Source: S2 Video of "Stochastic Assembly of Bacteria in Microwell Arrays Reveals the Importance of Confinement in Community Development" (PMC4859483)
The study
The authors etch arrays of small wells of different diameters into silicon, seed them with bacteria, peel off a parylene mask to remove cells lying outside the wells, seal the wells with an agar-coated coverslip, and follow the bacterial populations by fluorescence microscopy.

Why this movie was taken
It is part of the basic description of the sealed wells, before the growth experiments. It shows Pseudomonas aeruginosa (PA-01 in the methods) expressing GFP (green, marks the bacteria) in an array of 40 µm diameter wells, after seeding and sealing. The round green spots are the wells; nominal well depth is 20 µm. The methods note that the agar coating gives uneven background fluorescence. Single panel, epifluorescence, 10X objective, real-time playback. The printed clock (Acq. Time) runs from 0.290 to 9.067 s over 71 frames, about 0.125 s apart on average. No scale bar; the well diameter can serve as scale.

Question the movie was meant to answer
What does the GFP signal inside and outside the wells do over several seconds after sealing, and is it alike from well to well?

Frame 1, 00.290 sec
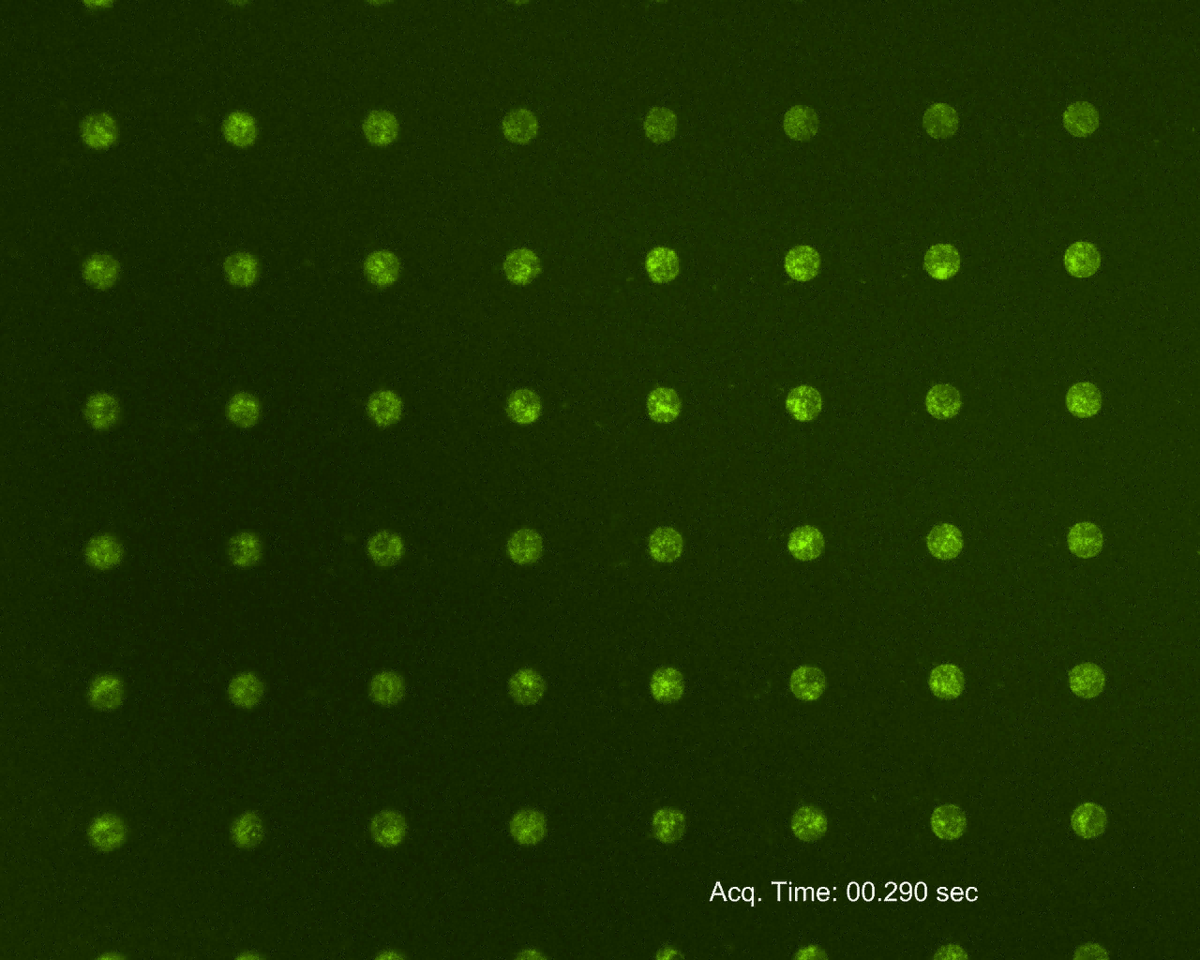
Each well is a tiny culture of Pseudomonas aeruginosa, rods a few micrometres long that make GFP in their cytoplasm, so the signal reports where cells are and roughly how many overlap through the depth. At 40 µm across and nominally 20 µm deep, a well holds about 25 pL. Its silicon walls confine the cells, while the agar lid keeps them wet and lets small molecules diffuse. In other work, this species swims with a single polar flagellum at a median of about 45 µm per second near glass (PMC5155295), so a free swimmer could cross a well in about a second. Division and GFP maturation take many minutes, so changes over these nine seconds should mainly reflect cell movement, fluid flow or bleaching. The movie therefore tests whether the cells are alive with motion and whether they stay in their wells.

Bacteria now occupy every well in view, with GFP ending sharply at most well edges. The grainy texture and brighter patches suggest crowded cells, some probably clustered or settled on the floor. Loading is similar but not identical, with GFP differing about twofold between the dimmest and brightest wells. The top complete row from the fourth well onward is dimmest, probably holding fewer cells. Between wells, faint specks lie mainly along the rows of wells, perhaps stray bacteria, over haze attributable to the agar. One frame cannot show whether any cell is swimming.

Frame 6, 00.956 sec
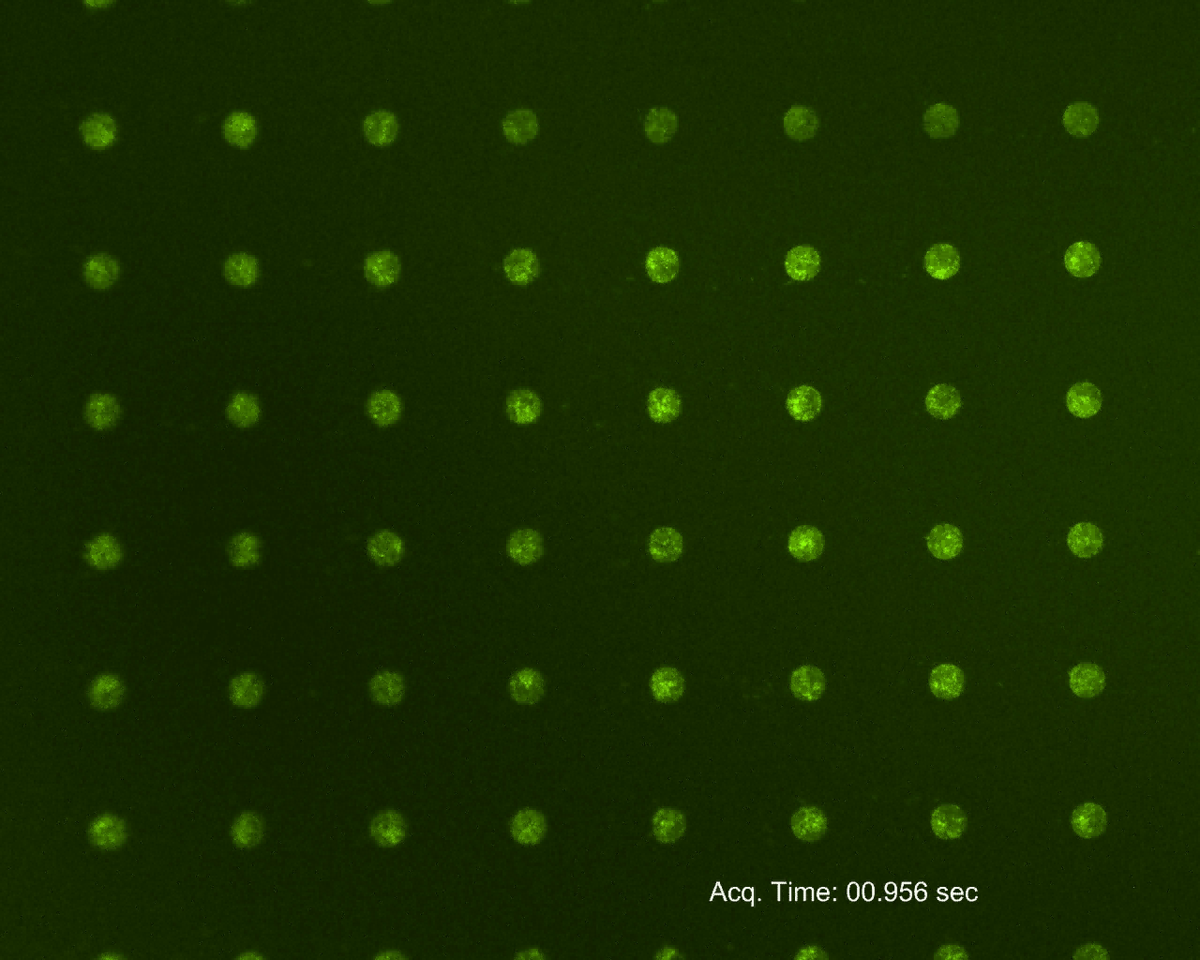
The bacteria are rearranging within their wells while staying confined, which fits a living, swimming population. In many wells the bright GFP patches shift, break up or reform within a few tenths of a second. In the third complete row, for example, the third well's dimmer centre fills in between 0.6 and 0.96 s, while the rims hold and whole-well GFP dips by only 2 to 3%. Brownian motion should move a rod only about a micrometre in this time, so patches changing over several micrometres suggest flagellar swimming, with cells probably crossing one another and changing depth. Camera noise adds some flicker, and slow stirring of the fluid is not excluded, although no shared drift direction is evident. Individual cells cannot be tracked here.

Some patches persist, such as the bright region of the sixth well in the fourth row, probably slower or attached cells. Between wells, several faint specks stay in place, suggesting stuck bacteria or debris. No cells are seen leaving, and the dimmer top-row wells remain dim.

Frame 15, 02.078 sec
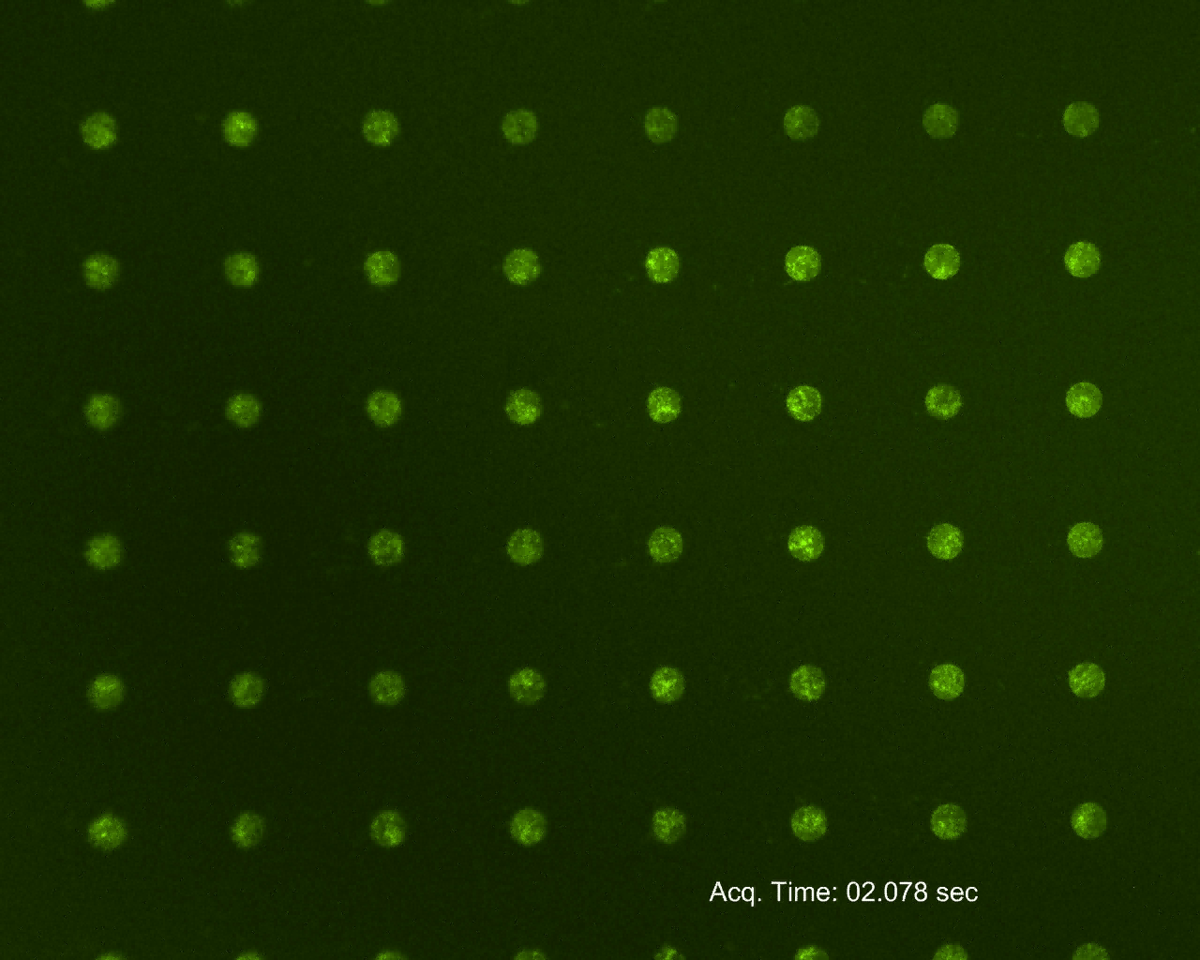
The bacteria keep redistributing inside their wells, with no sign of cells being gained or lost. The GFP texture changes from one moment to the next while each well keeps its outline, so cells are probably trading places and depths. Whole-well GFP has slipped by about 5%, in dim and bright wells alike and without GFP spreading past the rims, which points to bleaching rather than escape. In the third row, the fifth well is already brighter along its lower half, and that patch strengthens between about 1.0 and 1.6 s and is still there at 2.1 s.

Not everything mixes equally fast. The sixth well of the fourth row has kept its bright region since the first frame, long enough for free swimmers to cross the well, so that region probably contains slow, clumped or attached cells, although swimmers replacing one another could also maintain it.

The dim top-row wells stay dimmer than the wells directly below them, despite similar background haze, which favours fewer cells over uneven agar fluorescence. Faint specks between wells stay put, and no escape is visible.

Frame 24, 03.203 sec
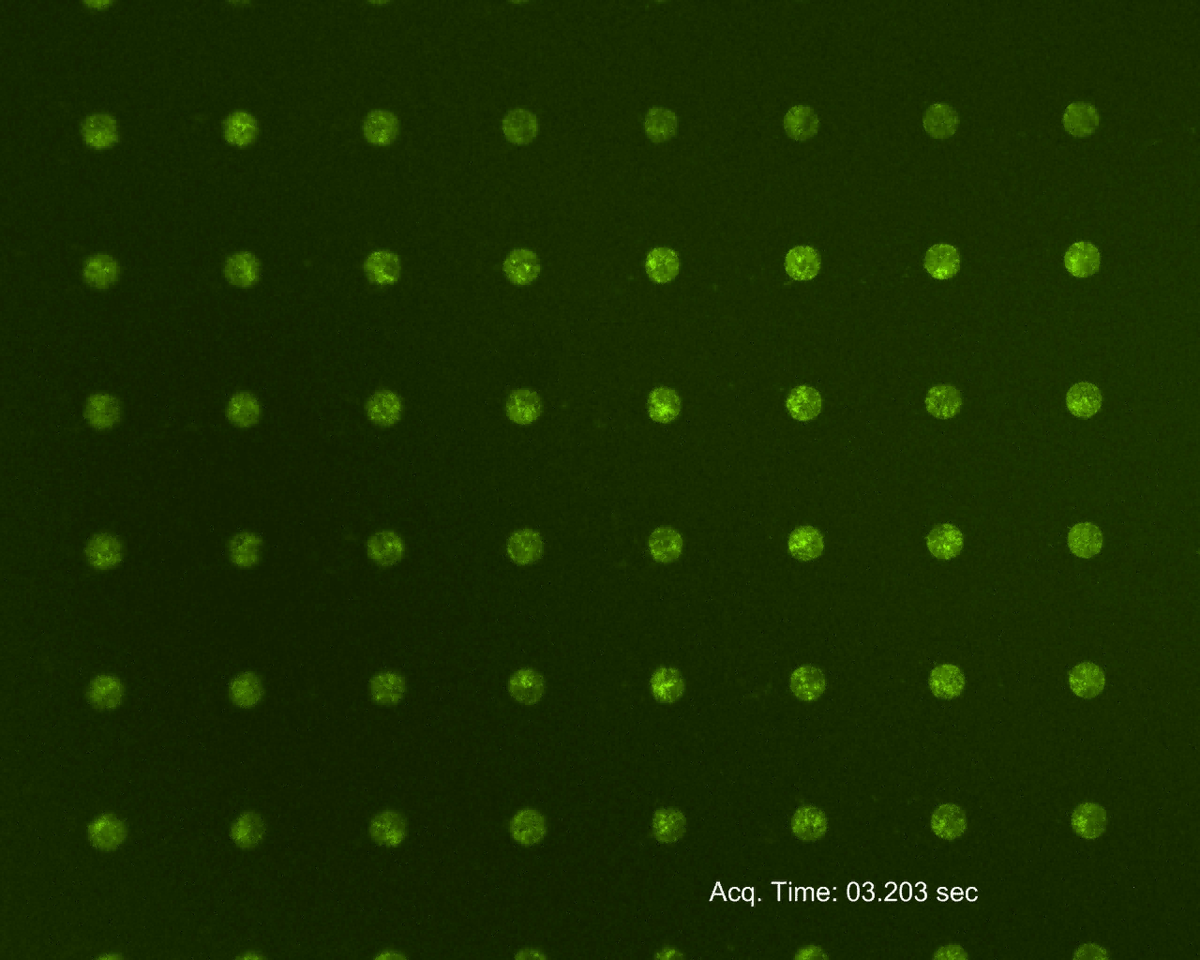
The bacteria keep reshuffling inside their wells, and fine patterns that mix within a second coexist with patches that outlast that mixing. In the seventh well of the third row, the GFP grain is redrawn repeatedly, as expected if cells there are still swimming through one another, yet its lower side stays somewhat denser. The fifth well of that row and the sixth of the fourth row keep a bright region throughout, as they have since the first frame. Holding for about three seconds makes slow, settled or surface-attached cells more likely, though swimmers lingering near a wall remain possible.

Continued swimming would mean these cells still have the proton motive force that turns the flagellum. Their GFP cannot show that, because mature GFP stays bright in idle cells. Whole-well GFP is now about 7% below its starting level, a slow fade shared by the wells, while the dim top-row wells keep the same relative dimness. Several faint specks between wells remain in place, so there is no visible exchange between wells.

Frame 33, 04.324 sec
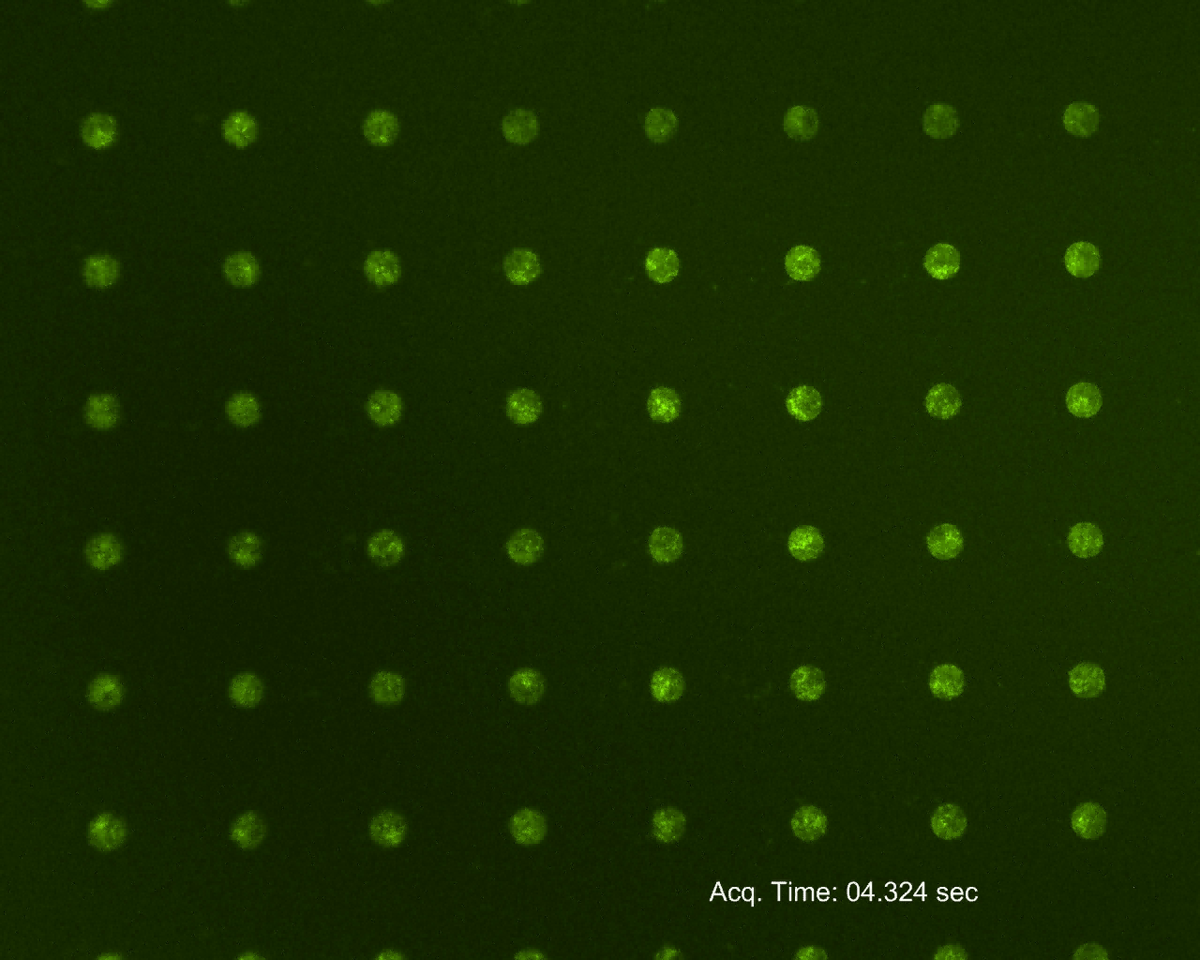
The bacteria remain in a steady state of confined motion, with local density still shifting but no sign of cells entering or leaving any well. In the sixth well of the third row, cells have been denser on the left since the first frame, and the contrast now grows, the left half rising from about 1.6 to more than 1.8 times the brightness of the right by 4.3 s. More cells have probably gathered near that wall or moved into better focus. The long-lived bright regions in the fifth well of that row and the sixth of the fourth row persist, but their internal grain keeps changing. That suggests mobile cells moving over or through a slower group, rather than one rigid clump.

Dense, respiring cells under a lid could eventually run short of oxygen and lose swimming power, but no slowing is evident yet. Wells on the left look smoother partly because they are less sharply focused, and their GFP pattern turns over about as fast as elsewhere, so their cells are probably just as mobile. Cells are not seen crossing between wells, and the dim top-row wells stay dim.

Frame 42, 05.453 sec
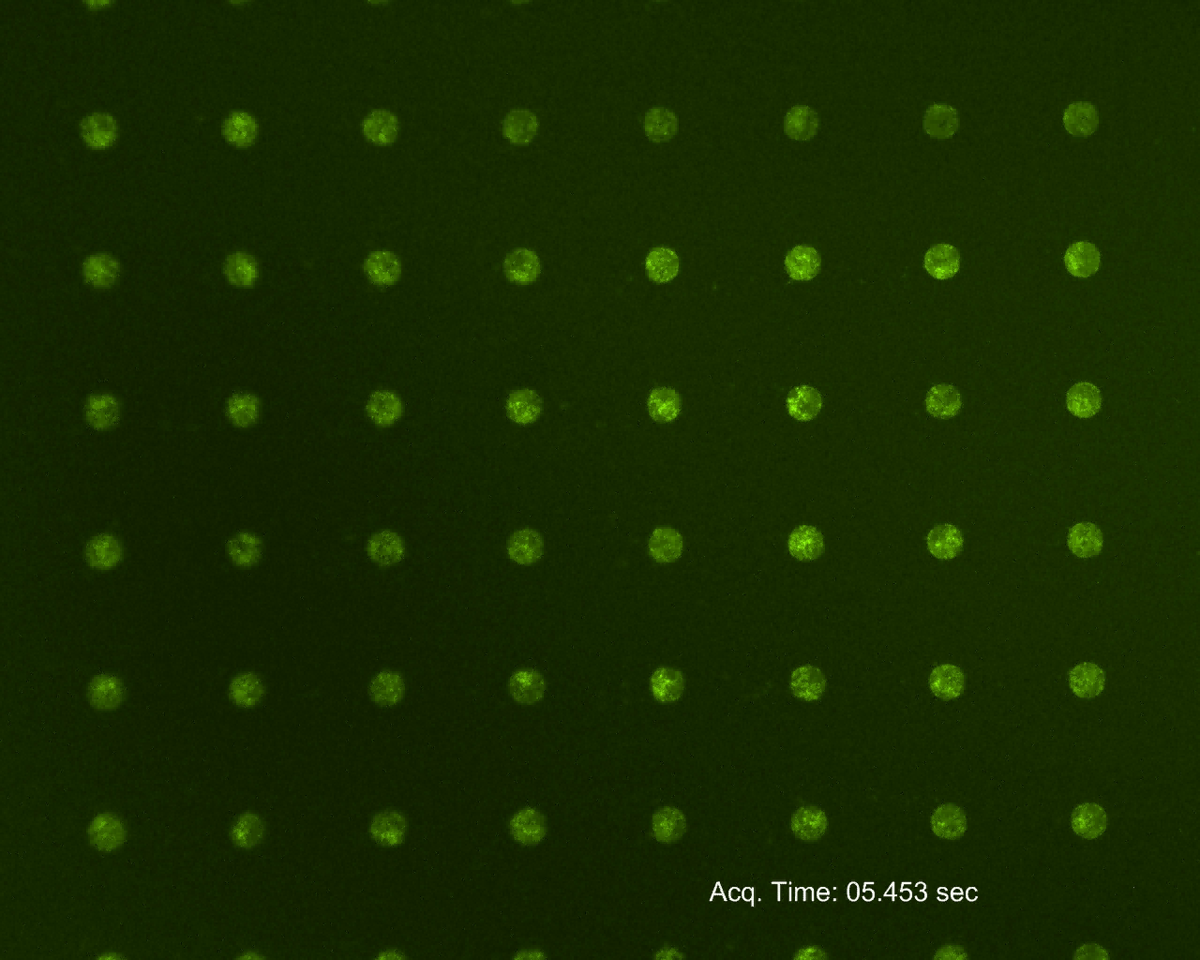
The bacteria are still mixing inside their wells, but crowding against a wall far outlasts the roughly one second a free swimmer needs to cross. In the sixth well of the third row, cells stay concentrated along the left side, where the grain keeps changing, while the opposite side remains smoother and dimmer. That crowding has lasted the whole five seconds so far and peaks at about 4.4 to 5.0 s, with the left half nearly twice as bright as the right, so a brief chance encounter is unlikely. In other work, *P. aeruginosa* swims more slowly close to a surface and its pili change how it interacts with one (PMC5155295). Either could hold cells here, and this resolution cannot separate them.

The bright region in the sixth well of the fourth row holds its contrast while its grain changes. In the fifth row, the fifth well has become more lopsided, its left side now clearly denser.

Whole-well GFP is about 11% below its start, evenly enough across wells to suggest bleaching rather than cell loss. The dim top-row wells stay dim, and a faint speck between wells in the second row has not moved, so confinement still holds.

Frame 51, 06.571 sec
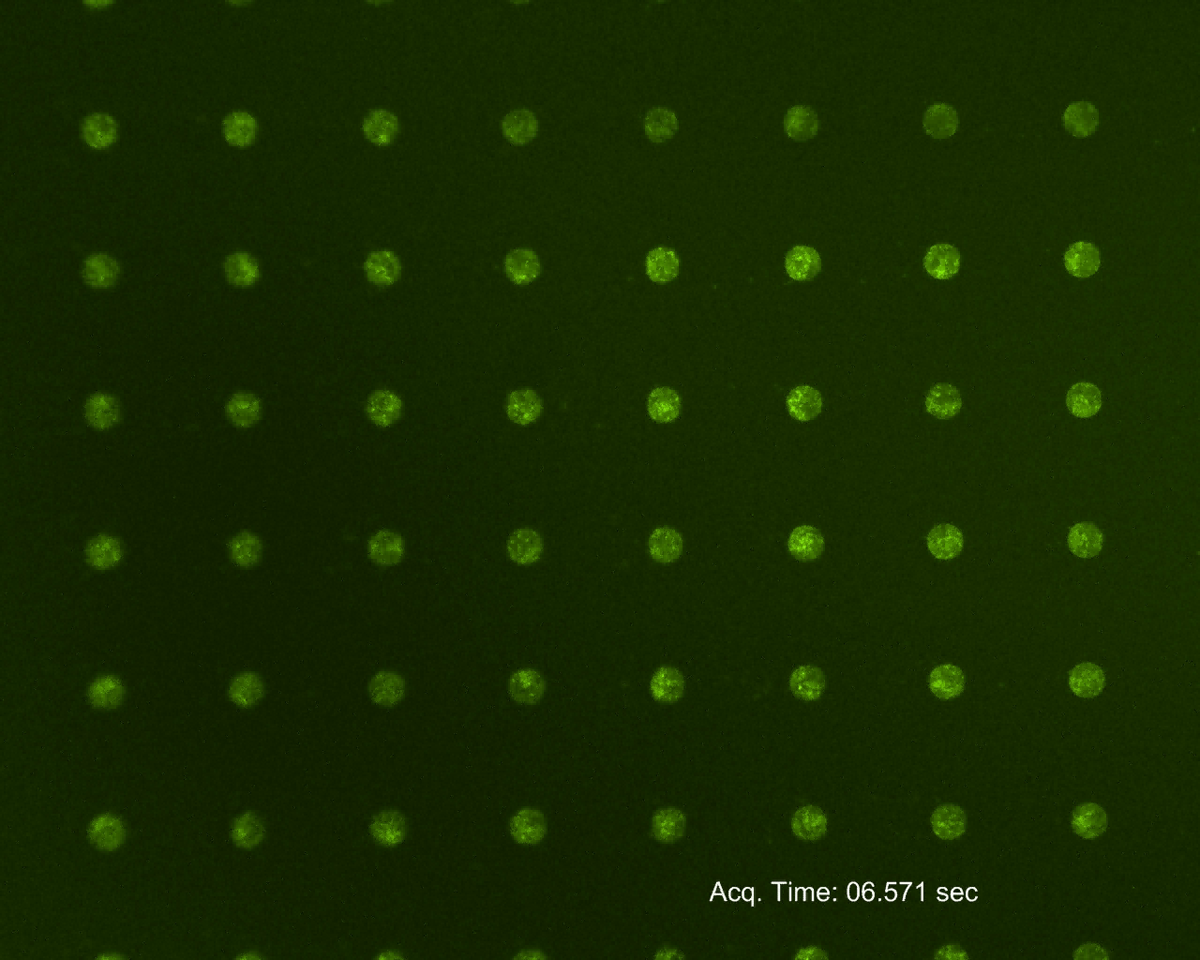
The bacteria keep redistributing without leaving their wells, and uneven crowding lasts for seconds even as the local pattern changes. In the fourth well of the fifth row, cells have been denser in the upper part since the first frame, with the upper half roughly 1.5 to 1.9 times as bright as the lower, yet small bright points there shift or fade. Probably some cells swim or change depth among slower neighbours, although cells continually replacing one another could give the same pattern.

In the sixth well of the fourth row, the bright region remains visible through 6.6 s. The left-side crowding in the sixth well of the third row is also still there, only slightly weaker than at its peak near 5 s. Its changing grain favours a loose accumulation whose members keep exchanging over one rigid clump.

Whole-well GFP continues its slow, shared fade, and the top-row wells stay proportionally dim. No general slowing or escape is visible, so neither oxygen shortage nor leakage has a detectable effect yet.

